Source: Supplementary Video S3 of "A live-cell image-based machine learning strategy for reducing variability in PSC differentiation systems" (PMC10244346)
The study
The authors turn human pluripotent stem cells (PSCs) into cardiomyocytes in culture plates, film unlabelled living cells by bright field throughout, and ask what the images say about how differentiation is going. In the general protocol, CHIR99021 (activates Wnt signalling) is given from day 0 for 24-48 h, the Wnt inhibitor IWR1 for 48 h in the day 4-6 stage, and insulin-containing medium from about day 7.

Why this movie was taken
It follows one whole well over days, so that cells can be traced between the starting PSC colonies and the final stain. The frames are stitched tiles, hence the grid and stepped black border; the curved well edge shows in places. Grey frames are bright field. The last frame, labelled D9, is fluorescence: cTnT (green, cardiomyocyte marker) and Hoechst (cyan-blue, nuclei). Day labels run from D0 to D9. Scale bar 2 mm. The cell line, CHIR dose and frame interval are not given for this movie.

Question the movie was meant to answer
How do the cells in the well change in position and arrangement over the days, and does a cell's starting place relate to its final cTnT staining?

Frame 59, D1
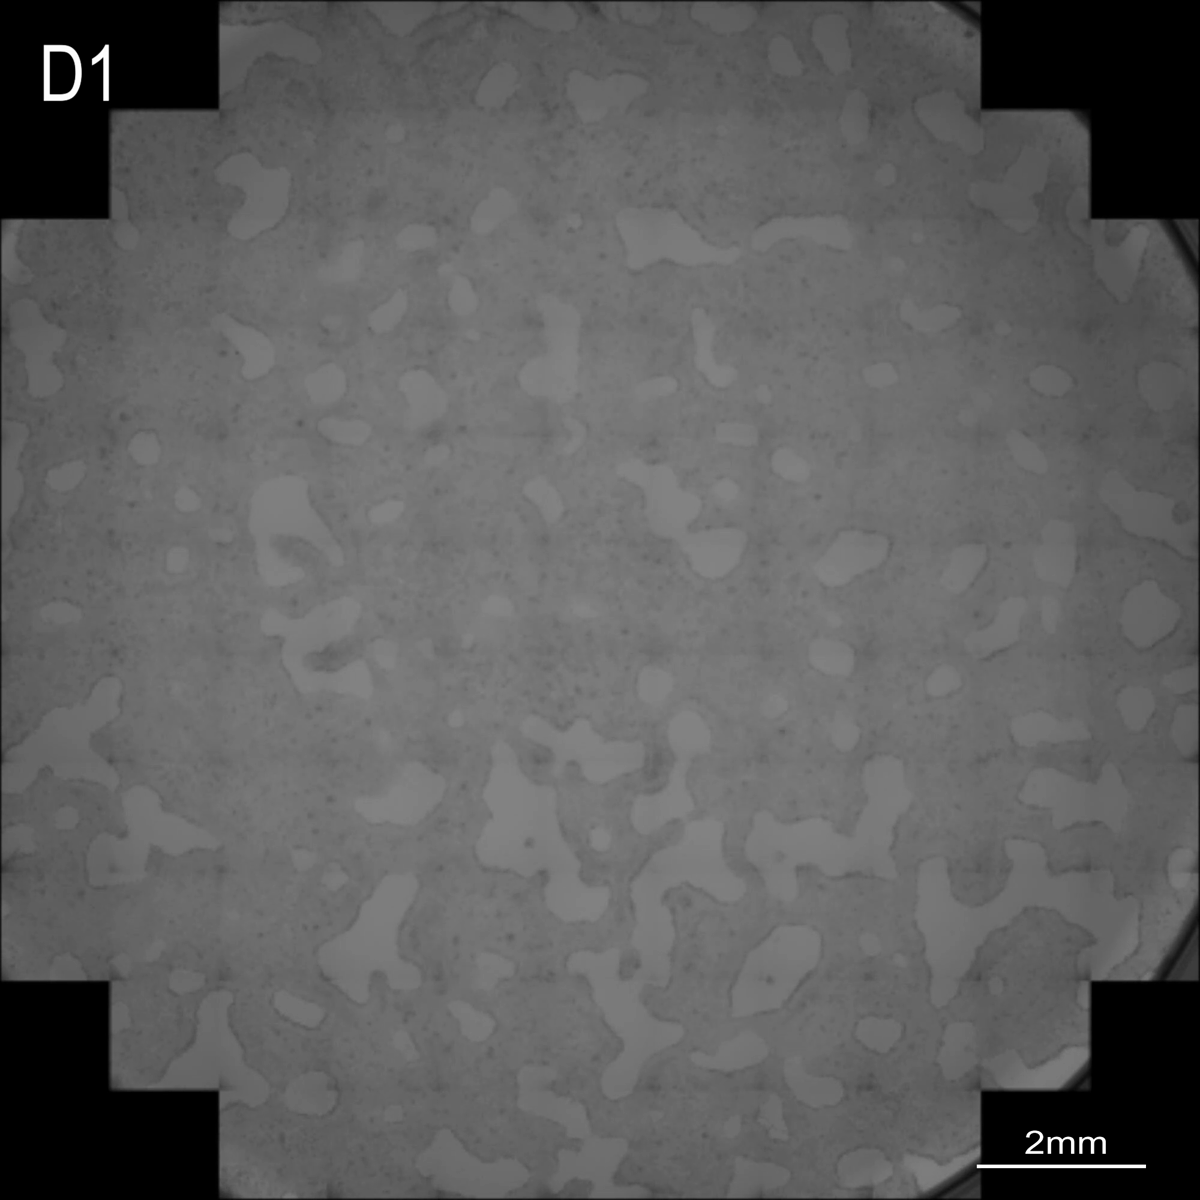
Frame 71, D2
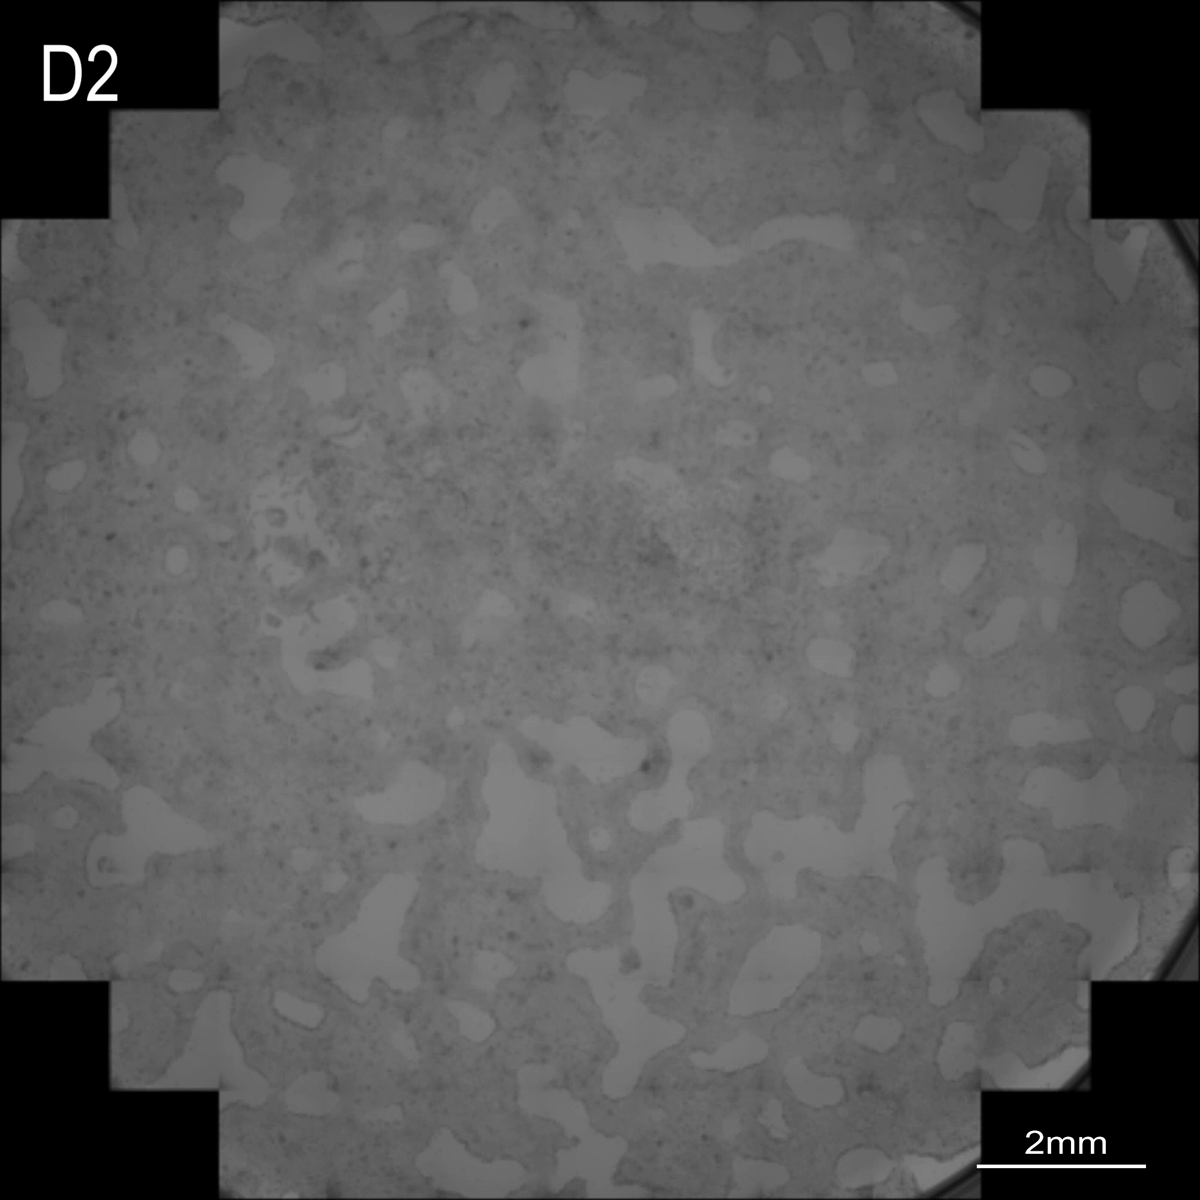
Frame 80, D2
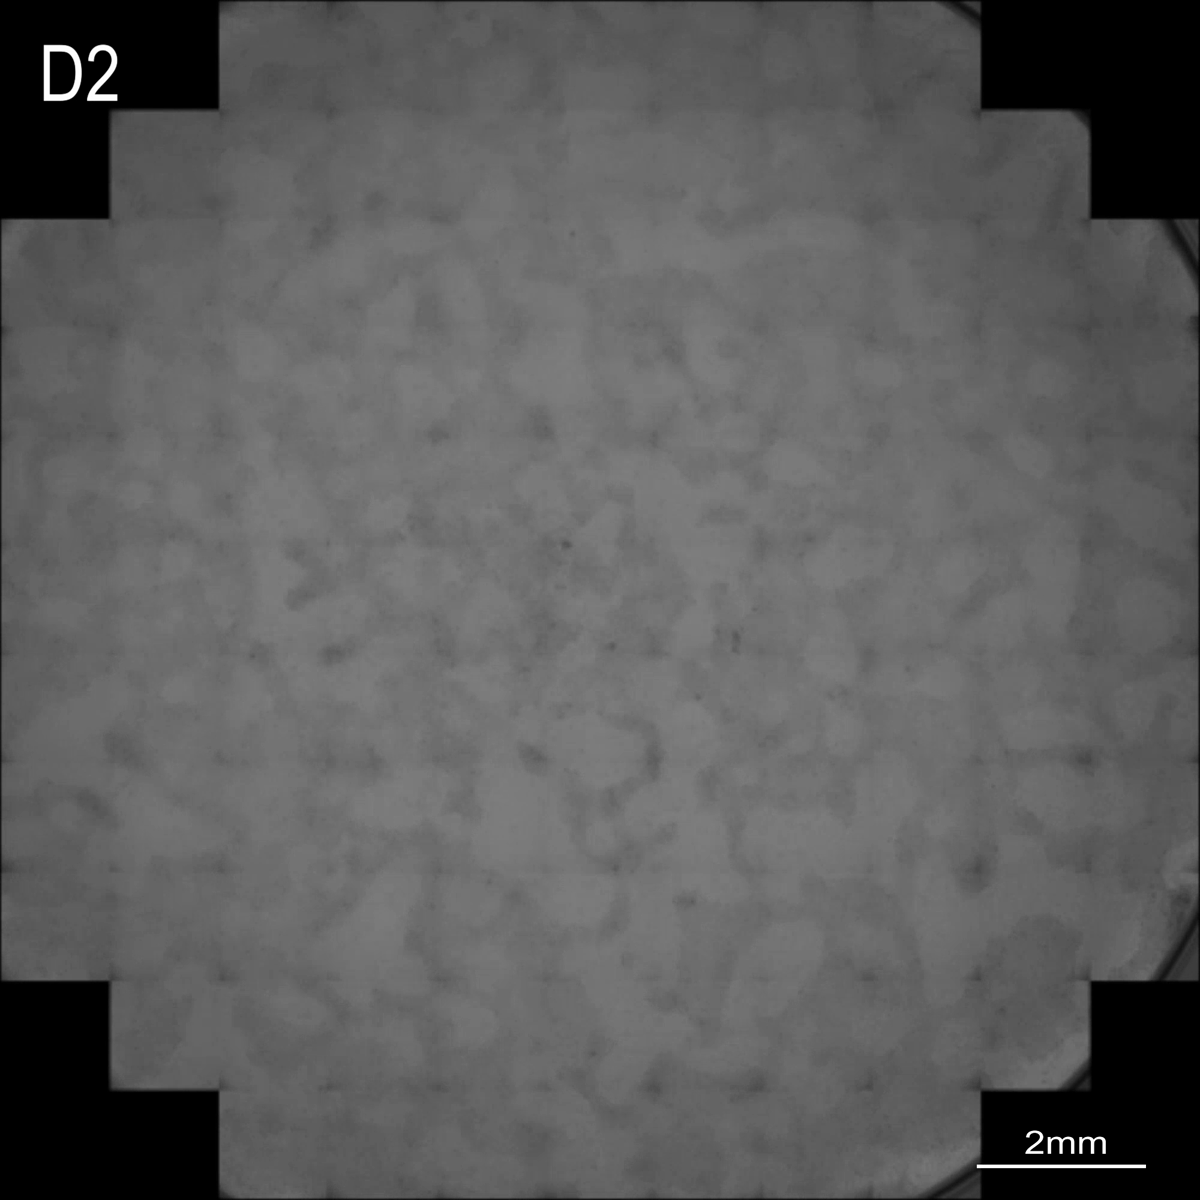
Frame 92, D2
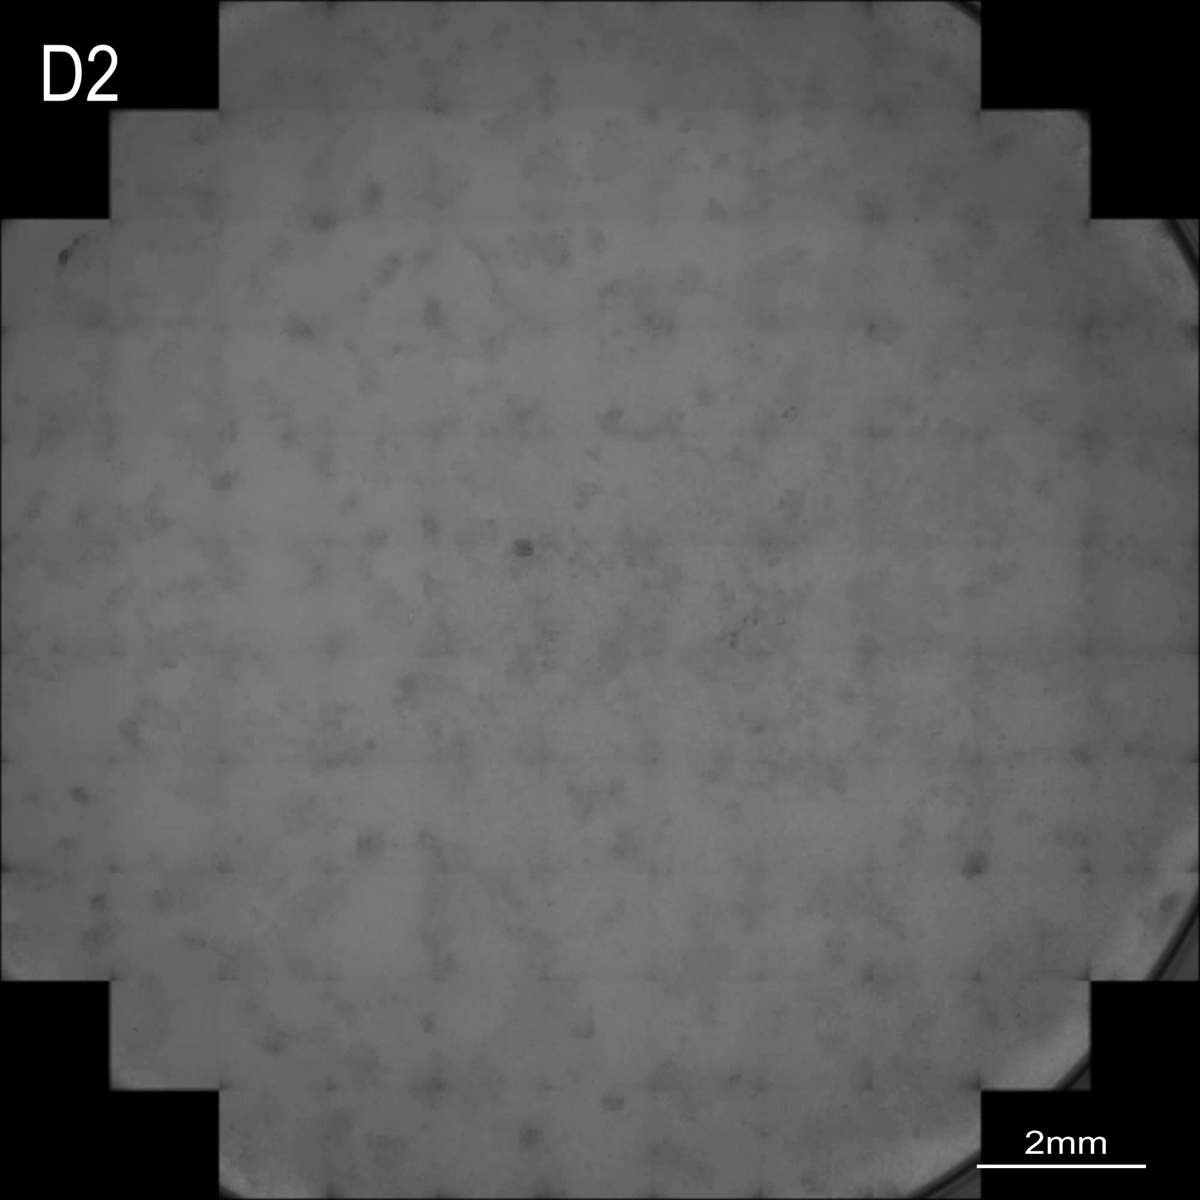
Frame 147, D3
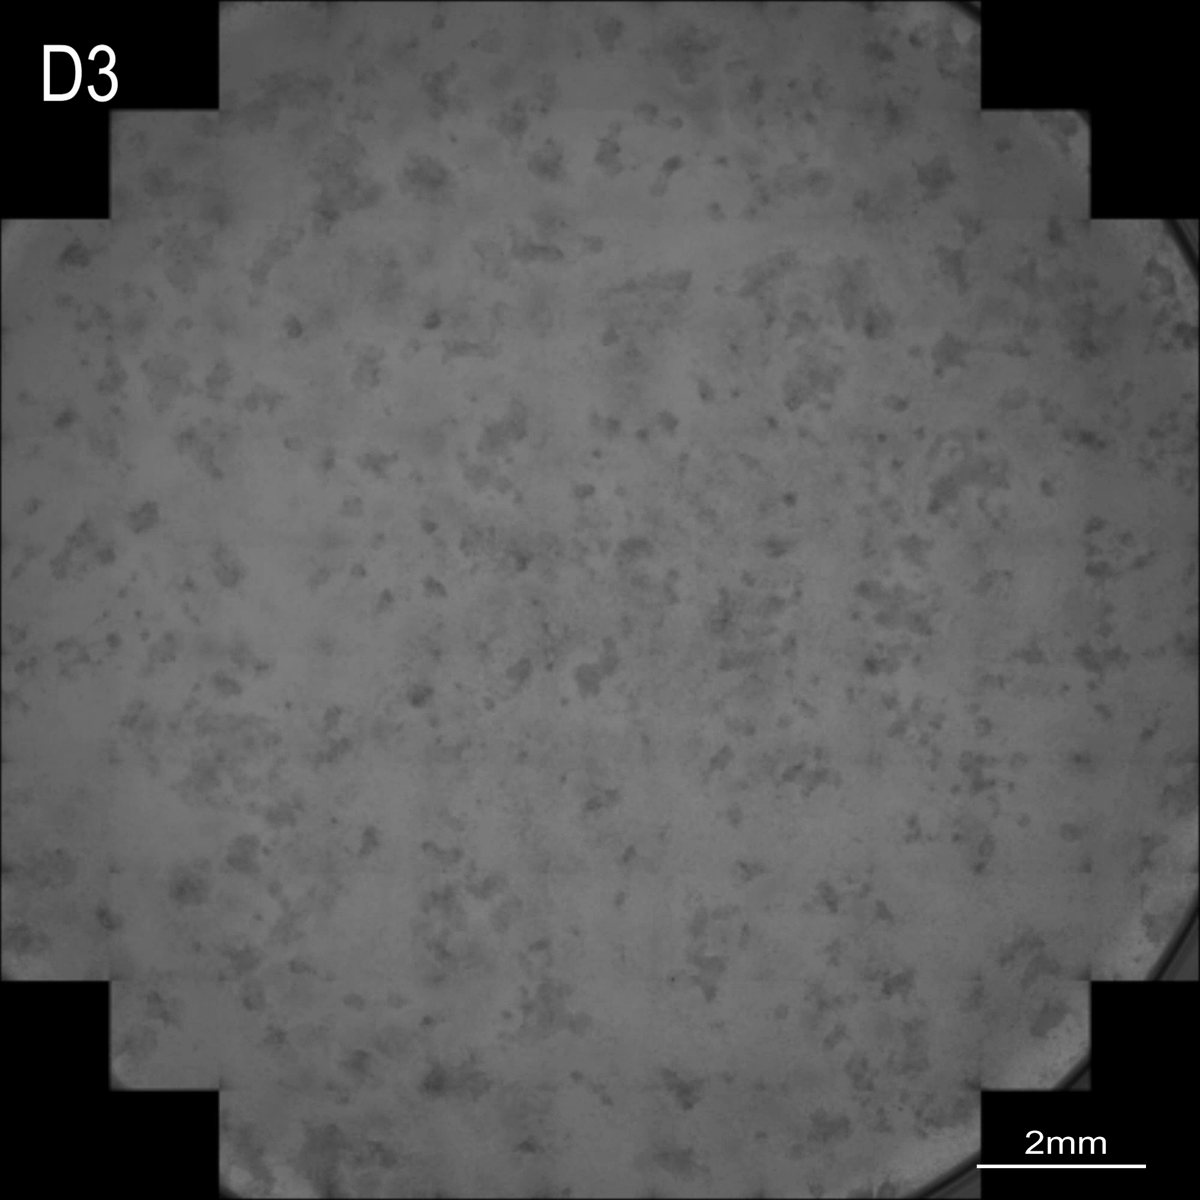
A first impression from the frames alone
Cardiomyocytes end up mainly where there were no cells at D1. Seen: the D1 gap map and the D9 cTnT map coincide. My earlier measurement gave cTnT on about 43% of gap sites, but under 8% of ground more than 0.2 mm inside colonies. Hoechst shows that much of the cTnT-negative ground still holds cells. Known: Brachyury appears first at colony edges in human PSC colonies under CHIR (PMC13108843). Inference: cells that leave margins for open floor may be favoured for cardiac fate, or committed cells may sort into thin ground. A negative image of the starting colonies would then predict fate days before any cardiac marker. The background asks whether starting place matters but does not predict this inversion.

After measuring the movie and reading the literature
Heart cells appear where colonies left gaps
In one filmed well, day-9 heart muscle cells covered about five times more of the floor that was bare at day 1 than of the floor under the colonies, a pattern the source paper itself reports and measures.

The test that the causal claim needs, following margin and interior cells to their final stain, cannot be run on this movie. What can be tested is where cTnT ends up, in one well. That observation is real, and it is already a headline result of the source paper.

At D1 the stem-cell colonies are separated by smooth, sharply bounded bare patches. At D9 cardiomyocytes form strands and islands. I registered the stained mosaic to the last live frames without using the D1 gaps; their correlation rose from -0.01 to 0.59. cTnT then covers 29.8% of former gap and 6.1% of former colony ground. The correlation of 0.305 was not reached by any of 71 rotated or mirrored maps, the largest being 0.088 with shifts. The contrast holds at five thresholds and in all four quadrants. Video S1, one unregistered field, leans the same way (56% against 35%).

Some measurements limit the claim. Nearly half of cTnT area (45%) lies outside gaps, so 'mainly' is loose. Fourteen of 72 gaps hold no cTnT, and 17 of 77 cTnT objects touch no gap. Touch counts beat the controls only modestly (81 and 78% against about 62%). Bright field at D4-D6 carries almost no match to the final map; dark clumps that do match appear from D6-D7.

The best explanation, at about 65%, is the authors' own: margin cells migrate into open floor from about 24-48 h after CHIR and tend to become cardiac, while cells deep in large colonies tend to fail. Brachyury appearing first at colony edges under CHIR agrees, as does the higher yield from smaller colonies at equal cell number. However, cTnT peaks at gap centres (61%), not at the old margin (12-17%), also within the 20 largest gaps alone. Condensation or sorting probably contributes. Favoured fate, sorting and local density are not separated, so the reader's interpretation is partly supported.

The paper describes the effect from this very movie (Videos S1, S3), carries a gap outline from 0 h to day-12 cTnT in Fig. 5a, and plots cell-free against cell-containing ground in five wells in Fig. 5b (about 0.40 against 0.14). It then predicts efficiency from starting colony shape. The idea that the negative of the colonies foretells fate is therefore reported, measured and used. What remains as new is a distance profile and a rotation control from one well. Interest is low.

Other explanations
1. Sorting or condensation of cells committed wherever they began: about 20% as the main cause, likely as a contributor. For: gap-centre peak in 20 large gaps; no bright-field match to cTnT at D4-D6, then clumps from D6-D7. Against: in the paper colony size changes the total yield, which sorting alone does not predict.
2. Local density or survival: thin ground favours cardiac fate whatever the origin. About 13%. For: bulk density with CHIR shifts mesendoderm patterning (PMC5155150, abstract). Not separable here.
3. Artefact (registration, radial pattern, shading, poor antibody access in thick ground): about 2%. Against: 0 of 71 controls match, 4 of 4 quadrants agree, and dark clumps in live bright field match cTnT (r=-0.63).

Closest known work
PMC10244346 (source; passages and Figs 1, 2, 3, 5 opened): same finding, same movie, same comparison, in 5 wells. Left as new: only the distance profile with its gap-centre peak, and rotation controls, in one well.
PMC13108843 (opened at passages): Brachyury restricted to colony edges at 24 h of CHIR, broader later; I found no map of final cTnT against starting gaps in the passages read.
PMC10064534 (opened at passages): hiPSC colonies freed to migrate outward make mesoderm and endoderm towards the edge; no exogenous factors, no cardiac readout.
PMC9857087 (opened at passages): mouse EpiSC colony edges differentiate and centres do not, more so in large colonies; other species, no cardiac readout.
PMC5155150 (abstract only): bulk density with CHIR shifts mesendoderm patterning; not positional.

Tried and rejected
Unregistered overlay: rejected because the mosaics are offset and scaled. First registration run returned no output and was redone. Counting gaps or objects that merely touch: kept but downgraded, because controls reach 61-62% on average. Hoechst: cTnT-negative gap and colony ground have similar signal (31.6 against 35.2), so negative ground is probably not bare; the higher value in cTnT+ areas (about 102) may be green bleed-through and was not used. Movies S2, S4, S5: unusable as tests. Single-cell tracing and replicate whole wells: not possible with these files.

